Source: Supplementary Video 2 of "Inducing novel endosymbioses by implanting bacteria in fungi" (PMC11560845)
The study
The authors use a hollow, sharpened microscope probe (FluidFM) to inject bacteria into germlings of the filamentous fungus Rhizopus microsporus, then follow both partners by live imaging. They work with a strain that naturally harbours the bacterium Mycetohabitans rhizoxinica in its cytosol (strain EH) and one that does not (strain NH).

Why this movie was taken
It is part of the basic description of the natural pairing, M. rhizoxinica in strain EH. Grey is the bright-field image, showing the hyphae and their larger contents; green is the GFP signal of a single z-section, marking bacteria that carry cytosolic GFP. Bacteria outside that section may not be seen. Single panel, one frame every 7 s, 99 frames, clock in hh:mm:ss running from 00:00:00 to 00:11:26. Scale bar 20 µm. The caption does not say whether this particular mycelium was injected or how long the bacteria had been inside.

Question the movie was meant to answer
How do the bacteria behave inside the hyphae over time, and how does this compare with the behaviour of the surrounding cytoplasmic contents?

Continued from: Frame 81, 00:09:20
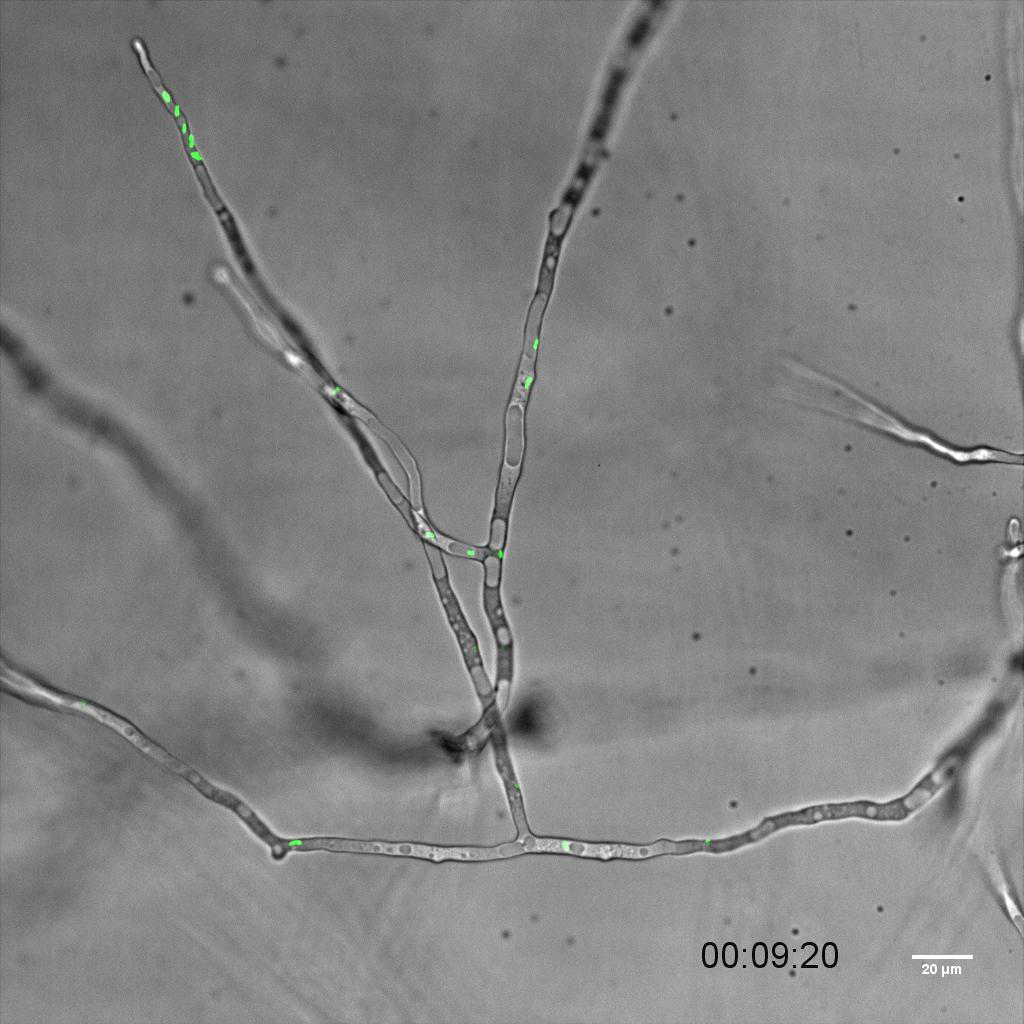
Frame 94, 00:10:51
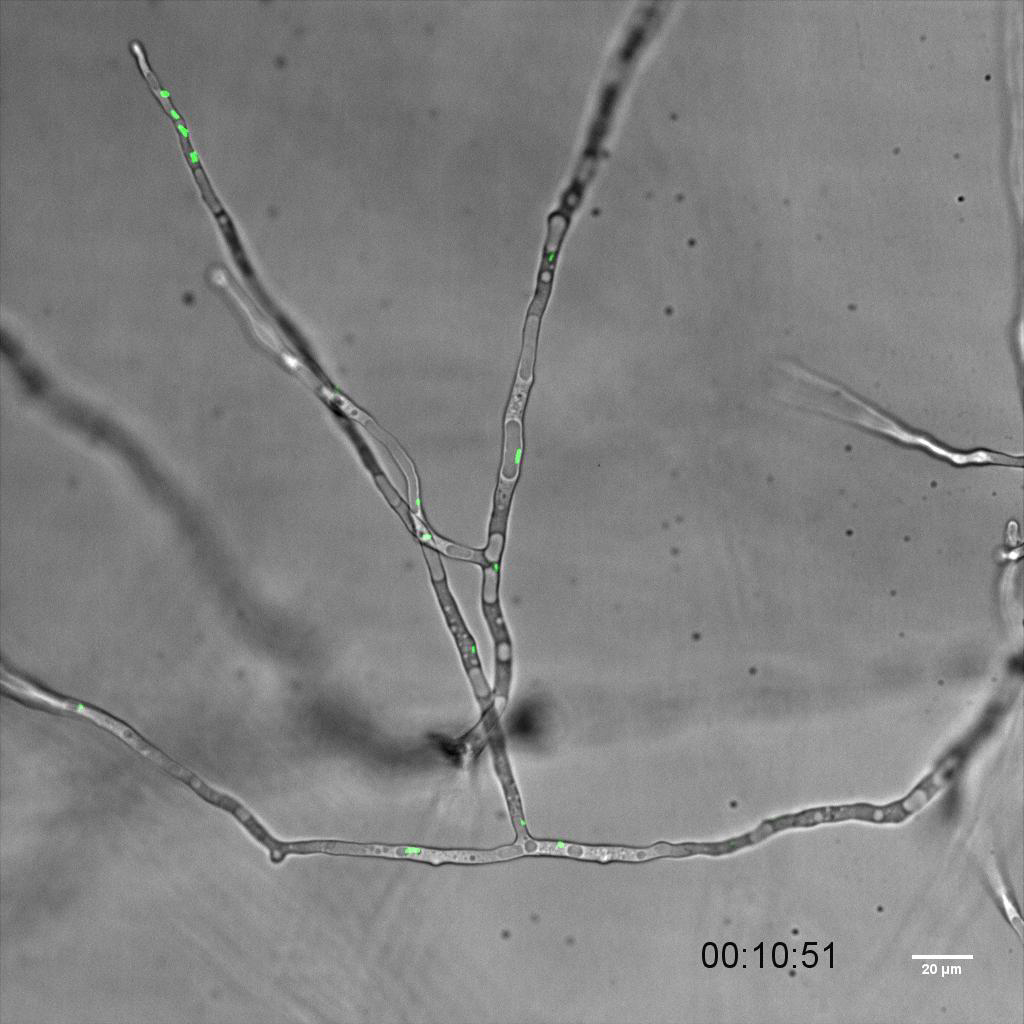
Two neighbouring bacteria near the granular plug part in opposite directions, which a single bulk stream cannot explain. After drift correction, the main hypha's vacuoles creep back another 3-4 µm. One rod runs back about 14 µm between 09:48 and 10:02, slips alongside the large vacuole and then holds there, wandering by only a few micrometres. The other, if correctly matched, advances about 34 µm tipward against the backflow by 10:23, near 1 µm/s. Microtubules of mixed polarity or opposing motors could do this, as could self-propulsion. The rod at the branch junction shifts about as far as its vacuole, so it is probably passive.

The long-distance runner covers another 39 µm past stationary vacuoles in bouts: a near-stall, a run near 0.9 µm/s, a slip of about 4 µm, then another advance. In the side branch, the rod at the mouth makes its own run, about 24 µm in 21 s from 09:41, squeezing past a nearly still vacuole to the left crossing. In the stem, a rod descends about 16 µm, then backs up 4 µm.

The tip group drops from five signals to four, supporting section changes over division.

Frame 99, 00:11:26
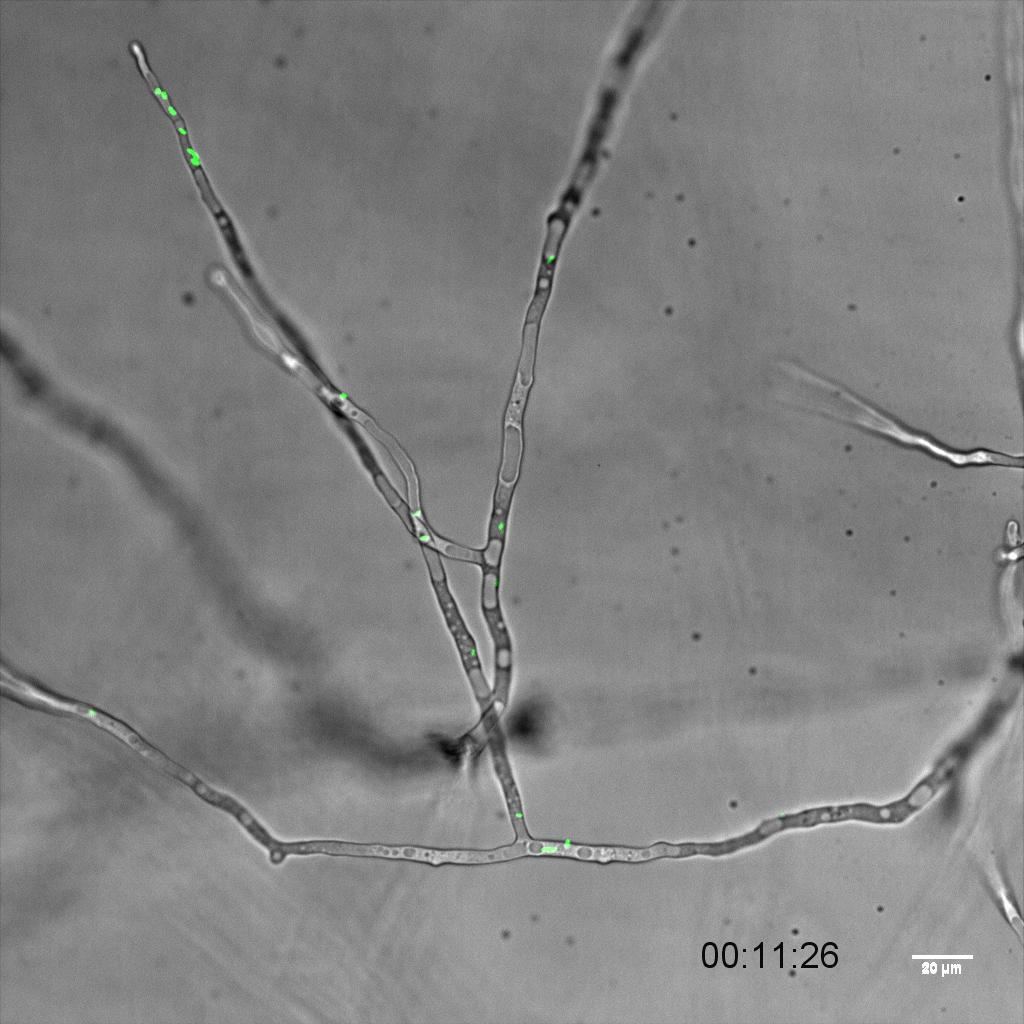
The long-distance runner ends the movie with its fastest run, travelling about 45 µm in 35 s. It accelerates from roughly 0.9 to 2.4 µm/s, then slows to 0.5. It passes the foot of the stem without turning in, slips by the vacuole there and is slowing just behind another bacterium at the last frame. Neighbouring vacuoles shift only 2-3 µm the same way, so flow helps little. The distance and directed bouts suit microtubule motors: in another fungus, *Ustilago maydis*, kinesin-3 and dynein together carry some endosomes up to 100 µm [PMC5476193]. Neither motor nor track is visible here, and speed alone does not exclude other drives.

In the main hypha, the rod beside the large vacuole pauses, then retreats about 23 µm at a fairly steady 0.8 µm/s, against about 2 µm of vacuole creep. The junction rod retreats 5 µm, slightly beyond its vacuole, so it may not be wholly passive. The tip group again only rearranges.

Overall, slow bulk flow carries bacteria at times, but intermittent, bidirectional independent transport dominates the long runs, probably helping symbionts spread through the mycelium.

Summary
*Rhizopus microsporus* hyphae moved vacuoles and granular cytoplasm by slow bulk flow, while some GFP-marked *Mycetohabitans rhizoxinica* made faster, separate runs. In the main hypha, flow first went away from the lower crossing (about 15 µm by 00:56, another 9 µm by 02:06) and slowed by 03:37. It stalled until about 06:18, then crept backward to the end. Early on, two rods near the branch junction moved about as far as the vacuoles, while a leading rod outran them. Just after 02:06 another ran about 17 µm back against the flow. Once flow stalled, bacteria still ran and reversed over 10-30 µm, with long pauses. From 08:03 a bacterium in the lower hypha covered about 165 µm past nearly stationary vacuoles, peaking near 2.4 µm/s and slowing just behind another bacterium at the end. The group behind one tip mostly rearranged locally. Motors on microtubules are a plausible driver, but no track or motor was visible. Such movement could help symbionts reach new hyphae and spores.

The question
The bacteria move intermittently, in both directions and individually; vacuoles and granules move more slowly and mostly together. Some bacteria are carried by flow (00:56-02:06), but the long runs exceed it. The best evidence is the run against the flow just after 02:06, movement during the stall (03:37-06:18), when one rod ran about 30 µm back as another left tipward near 2 µm/s, the lower-hypha run (08:03-11:26), where vacuoles shifted only a few micrometres, and neighbours parting near the plug (09:20-10:51).

The movie answers the behavioural question clearly for the tracked bacteria, but only partly for the whole population. A single section loses bacteria, identities are uncertain at 7 s intervals, and vacuoles may not report thin streams along the wall. It does not identify the mechanism. The same paper's Supplementary Video 4 helps: under the dynein inhibitor ciliobrevin D the bacteria largely hold their places (about 0.8 overlap of their positions after 30 s, against 0.4 before and 0.5 on recovery), while the solvent control stays mobile throughout (about 0.3). That points to dynein, though with few germlings and a drug that may act elsewhere.

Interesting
1. Bacteria run, pause, reverse and slip past vacuoles that nearly fill the hypha. This could mean they switch between opposing motors on tracks near the wall; actin-based movement or self-propulsion remain possible. Confidence: high for the behaviour, moderate for dynein's involvement given the inhibitor video, low for the opposing motor and tracks. Test with acute microtubule or actin depolymerisation, labelled tracks, and injected beads or killed bacteria.

2. The tip group stays within several micrometres while bacteria elsewhere run far, and that tip shows no clear extension after drift correction. Tracks or transport may be inactive there, or the bacteria may be tethered or crowded. Confidence: high for weak mobility, low for cause. Compare growing and arrested tips using z-stacks and photoactivated bacteria.

3. Bulk flow in the main hypha reverses by many micrometres, while vacuoles in other hyphae shift less and out of step: those in the lower hypha beyond the stem foot slide about 6 µm toward it by 04:47, then partly return. Pressure may be redistributing between connected branches, perhaps as tips or vacuoles change. Confidence: fairly high for reversal, low for cause. Image inert tracers faster while changing local osmolarity or severing one branch.

